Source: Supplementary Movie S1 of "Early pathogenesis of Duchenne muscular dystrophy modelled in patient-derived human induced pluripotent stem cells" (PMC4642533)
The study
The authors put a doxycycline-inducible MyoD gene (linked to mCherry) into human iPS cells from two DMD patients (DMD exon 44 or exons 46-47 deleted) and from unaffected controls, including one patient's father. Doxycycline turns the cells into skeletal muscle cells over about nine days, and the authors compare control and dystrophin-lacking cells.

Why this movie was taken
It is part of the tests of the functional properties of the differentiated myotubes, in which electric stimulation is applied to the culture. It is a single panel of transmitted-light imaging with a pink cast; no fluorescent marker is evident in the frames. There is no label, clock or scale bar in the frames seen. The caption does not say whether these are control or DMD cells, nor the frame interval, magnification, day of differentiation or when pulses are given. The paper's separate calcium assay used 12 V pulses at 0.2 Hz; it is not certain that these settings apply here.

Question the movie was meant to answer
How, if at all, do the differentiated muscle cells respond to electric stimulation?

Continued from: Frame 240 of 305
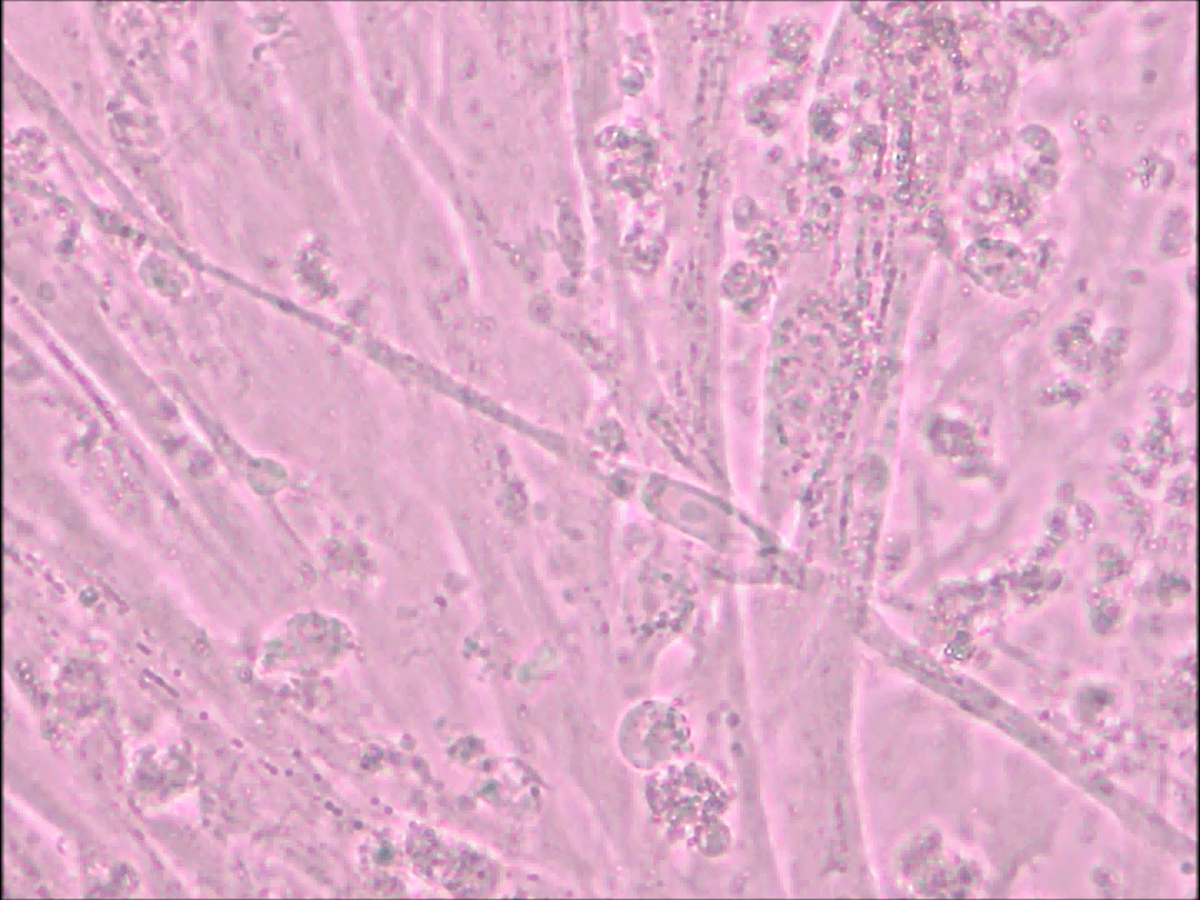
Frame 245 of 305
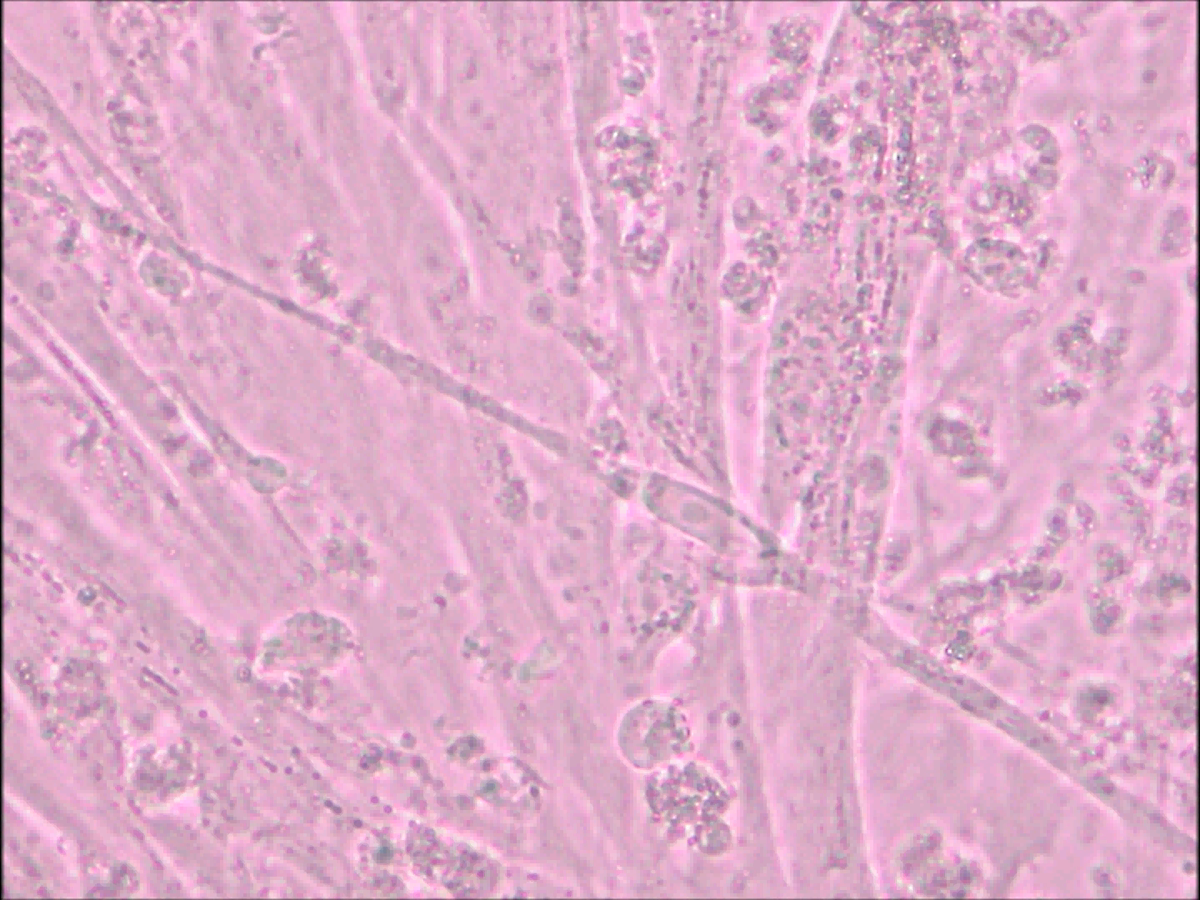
The broad cell beneath the junction starts its ninth twitch at frame 241. The junction's dark edge, the granule-rich myotube and the round body on it are drawn toward it in one step, and its oblique streaks sharpen at the same time. The lower part of the broad cell moves up to meet them.

Another unit joins by frame 245: the elongated cells with strings of dark granules, beyond the parallel myotubes, shift along their own axis. The crossing cells, which would be due to contract on their every-second pattern, do not pull the long fibre within this interval. The granule-string cells moving without the crossing cells suggests that they are a separate contractile unit, not just tissue dragged by that group.

Neighbouring cells therefore respond to the same event differently. Threshold, recovery of excitability or refilling of calcium stores could each decide whether a given cell fires.

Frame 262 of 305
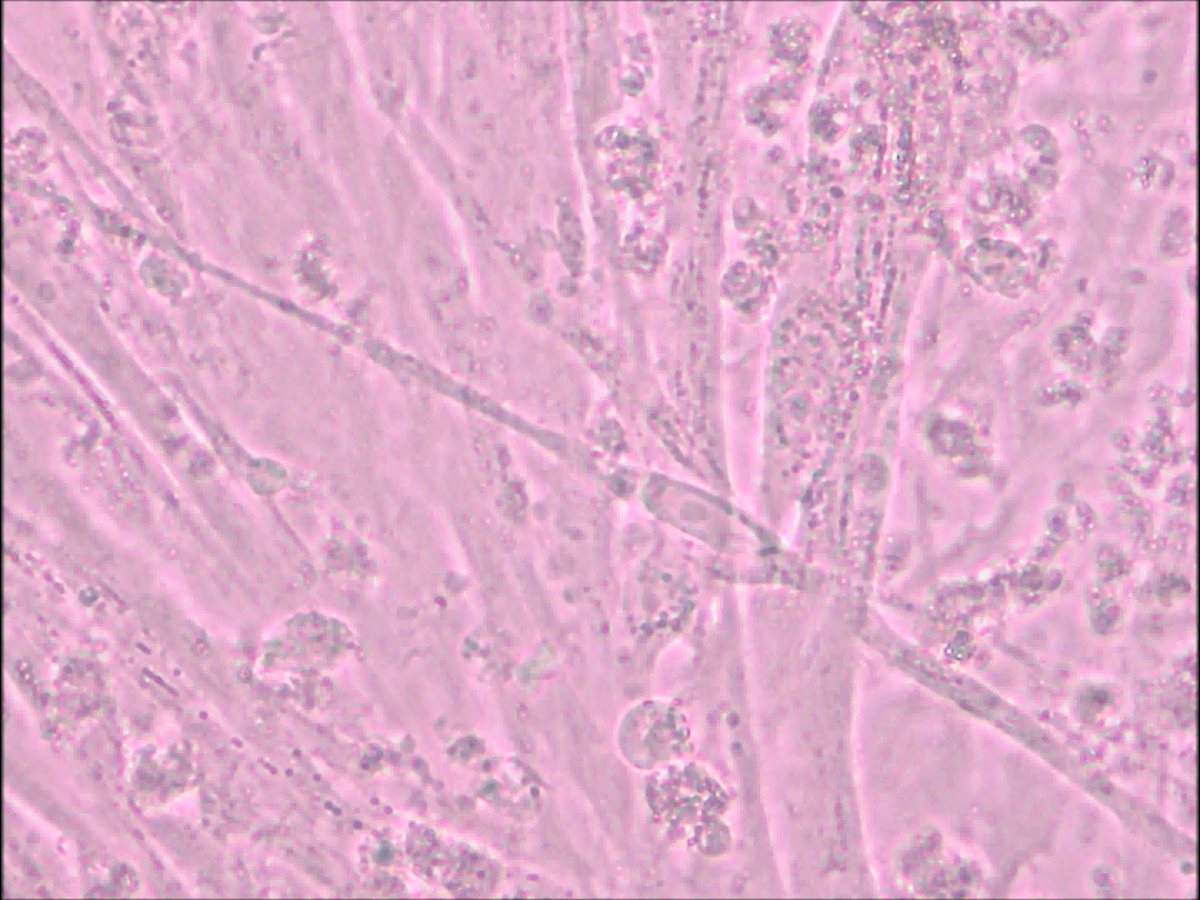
The broad cell beneath the junction relaxes from its ninth twitch. The junction and granule-rich myotube slide back between frames 249 and 257, and the cells with strings of dark granules beyond the parallel myotubes return by about frame 261. The crossing cells stay at rest, so they have now missed two successive events after contracting with every second one until then. A cell working close to its threshold could drop out like this.

The long fibre beyond the junction, and the granular debris lying against it, stay almost still throughout. Loosely attached material should move with a fibre that shortens beneath it, so this stretch is neither contracting nor pulled much by the broad cell. The force is borne mainly by the broad cell and the tissue on its own axis.

The culture responds cell by cell: adjacent muscle cells either twitch, are dragged, or remain still, and they all regain their resting geometry.

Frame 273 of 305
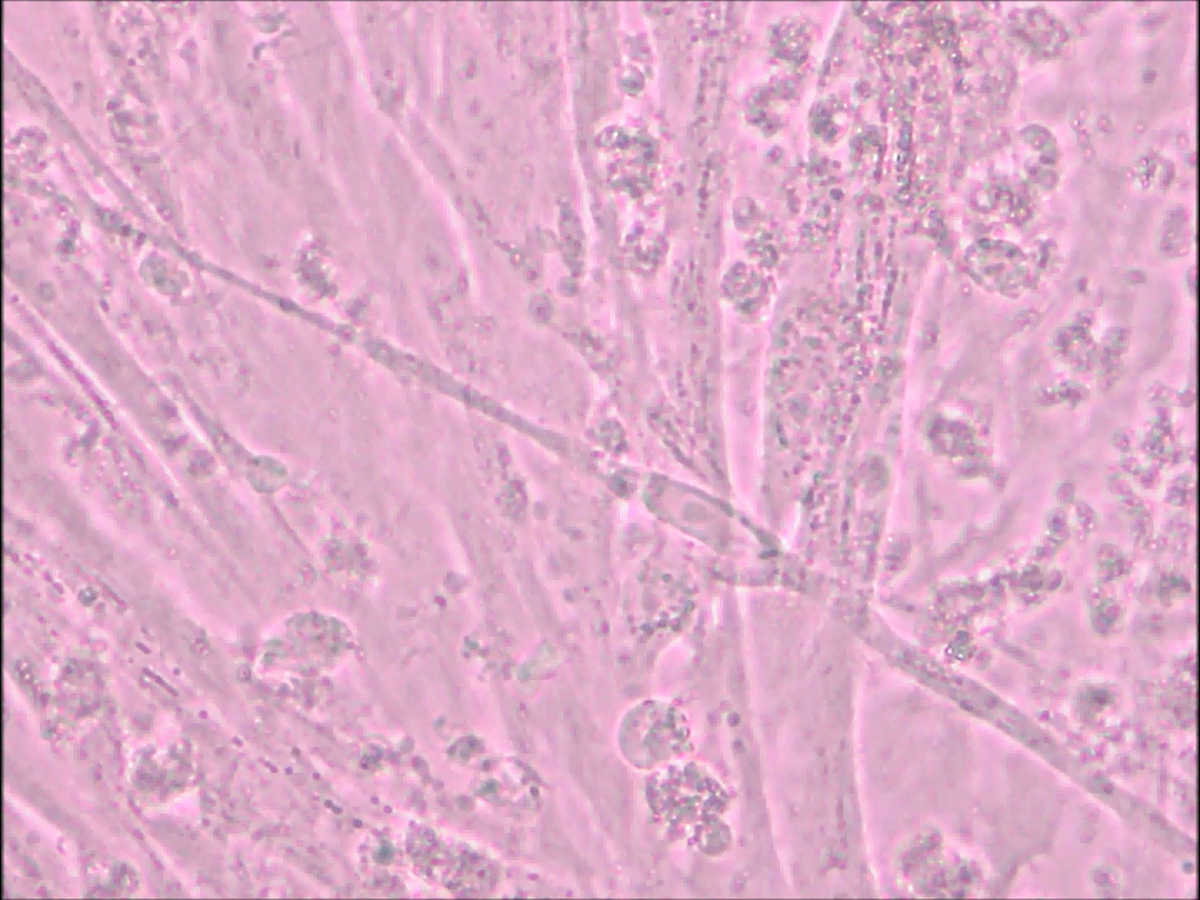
The broad cell beneath the junction begins its tenth twitch. The junction and the granule-rich myotube start to move toward it at frame 269 and are drawn fully by frame 273, again about thirty frames after the previous onset. The crossing cells rejoin at frame 273, beginning to pull the long fibre sideways after two missed events.

Their return shows that the silence was a temporary failure to fire, not damage or detachment. They again start with or just after the broad cell, so whatever triggers them keeps the same phase. That fits pulses arriving at every broad-cell twitch, with the crossing cells answering only some of them.

The broad cell's twitch is about as large as its early ones, so neither fatigue nor calcium-overload contracture, a known risk when membrane is torn under load, is evident. This does not test dystrophin, since the loads are small and the genotype is unknown.

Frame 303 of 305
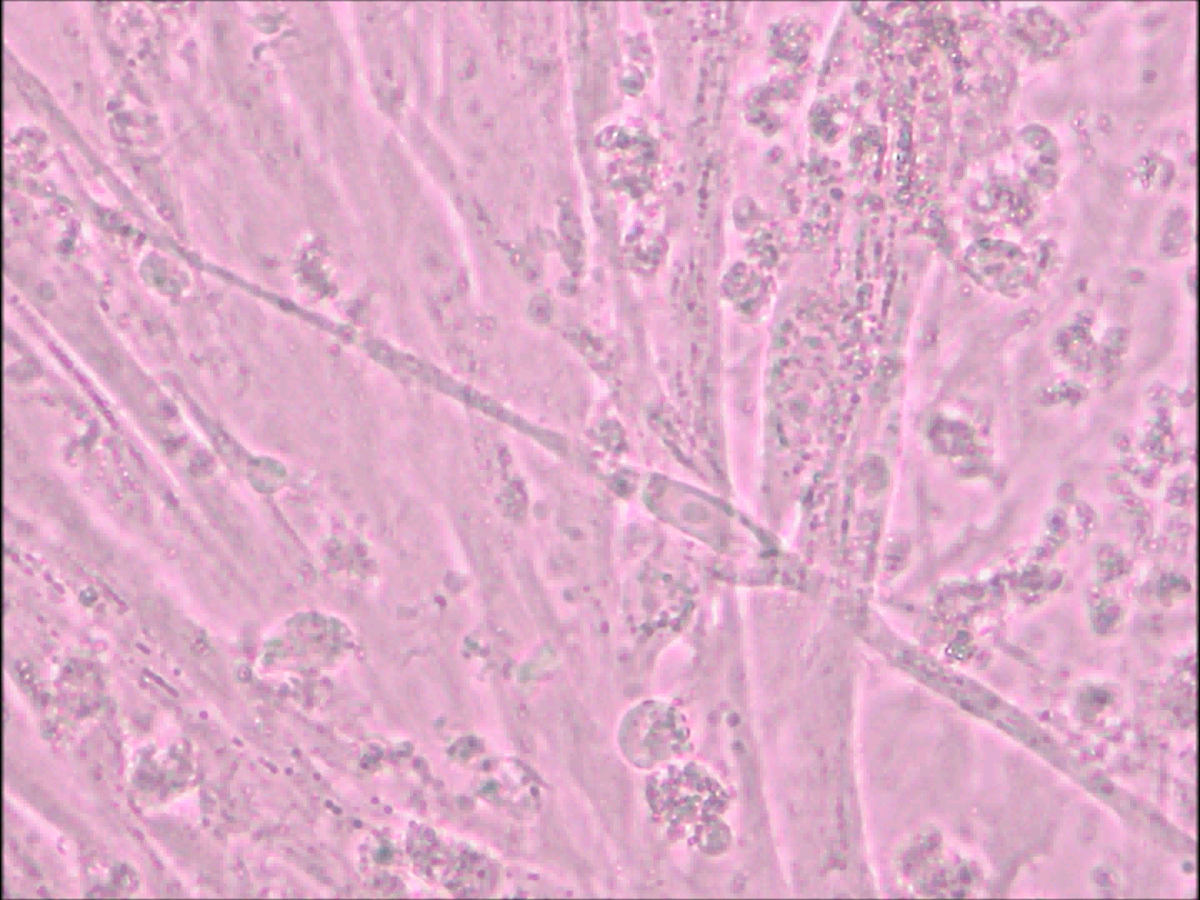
The muscle cells complete one twitch and begin another as the movie ends. The crossing cells reach full pull at frame 277 and release from about 285, letting the bowed long fibre straighten. The broad cell beneath the junction relaxes over frames 281 to 289, then draws the junction and granule-rich myotube toward it again at frame 301. This is its eleventh twitch, and the culture is not at rest in the last frame.

MyoD has therefore produced cells whose contractile machinery works: they shorten quickly, relax, and repeat at a steady interval of about thirty frames. In muscle this requires calcium release, cycling cross-bridges and reuptake, so that chain is probably present here, although only shortening is visible.

The regularity, and the other groups contracting at the same phase or skipping whole events, fit responses to electric pulses. With no pulse marker or unstimulated control, spontaneous rhythm cannot be excluded. Nothing here bears on dystrophin or separates DMD from control.

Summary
MyoD-driven human iPS cells have formed elongated, attached muscle cells that twitch repeatedly. In mature muscle, a depolarised membrane makes Cav1.1 open RyR1, released calcium lets myosin pull actin, and SERCA restores rest. Only the mechanical output of that chain shows here.

The broad, thin cell beneath the junction is the most regular unit. It is already shortening at frame 1 and starts again near frames 33, 61, 93, 121, 153, 181, 213, 241, 273 and 301, a mean interval of about 30 frames. The junction and granule-rich myotube are drawn in from one end and the cell's own lower part from the other. Each twitch is over within about 20 frames.

Cells crossing beneath the long fibre contract with only some of these twitches (near frames 5, 65, 125, 185 and 273) and bow the fibre sideways. The parallel myotubes contract strongly once, at frames 125 to 135, and take until about frame 177 to return. The long fibre is mainly dragged, and cells on the far side of the junction stay still.

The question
The cells do contract, rhythmically and reversibly, and the movie probably shows their response to the pulses. The support is the steady interval over ten cycles, the abrupt onset, the full recoil, and several groups starting at nearly the same phase. The far side of the culture stays still, which excludes drift. In mouse C2C12 myotubes, evoked contractions are synchronised with the pulses, although a few myotubes also contract spontaneously (PMC3534077). No pulse marker or unstimulated period is shown, so a regular spontaneous rhythm cannot be excluded, and the frame interval is unknown, so the rate cannot be given in hertz or matched to the 0.2 Hz calcium assay. The twitches are small, in line with the weak contractility reported for human myotubes (PMC6695424). Calcium is not seen, and nothing separates DMD from control.

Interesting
First, neighbouring cells follow the same rhythm at different ratios. The broad cell responds every time; the crossing cells respond every second time, then miss two events in a row before resuming. Incomplete recovery of excitability or of calcium stores, or a threshold close to the pulse strength, could cause this. The pattern is clear; the cause is a guess. A pulse marker, changes of pulse rate and voltage, and calcium imaging would separate failed excitation from failed release.

Second, the parallel myotubes contracted once in the whole movie, more strongly and with much slower relaxation than the broad cell. They may be less mature, with slow calcium reuptake, or may have fired spontaneously. Confidence in the event is high and in its trigger low. Calcium imaging with a SERCA inhibitor, and later SERCA and α-actinin staining, would test this.

Third, the granule-rich myotube is moved most near the junction and least at its far end, so it is probably stretched by the broad cell, not shortening itself. Its rows of dark granules could be lipid droplets, lysosomes or stress vacuoles, perhaps reflecting uneven conversion or toxicity from forced MyoD expression. The stretch is measured; the identity of the granules is a guess. Lipid, lysosome and death dyes with myosin heavy chain staining would show whether granule-rich cells are poorly converted.

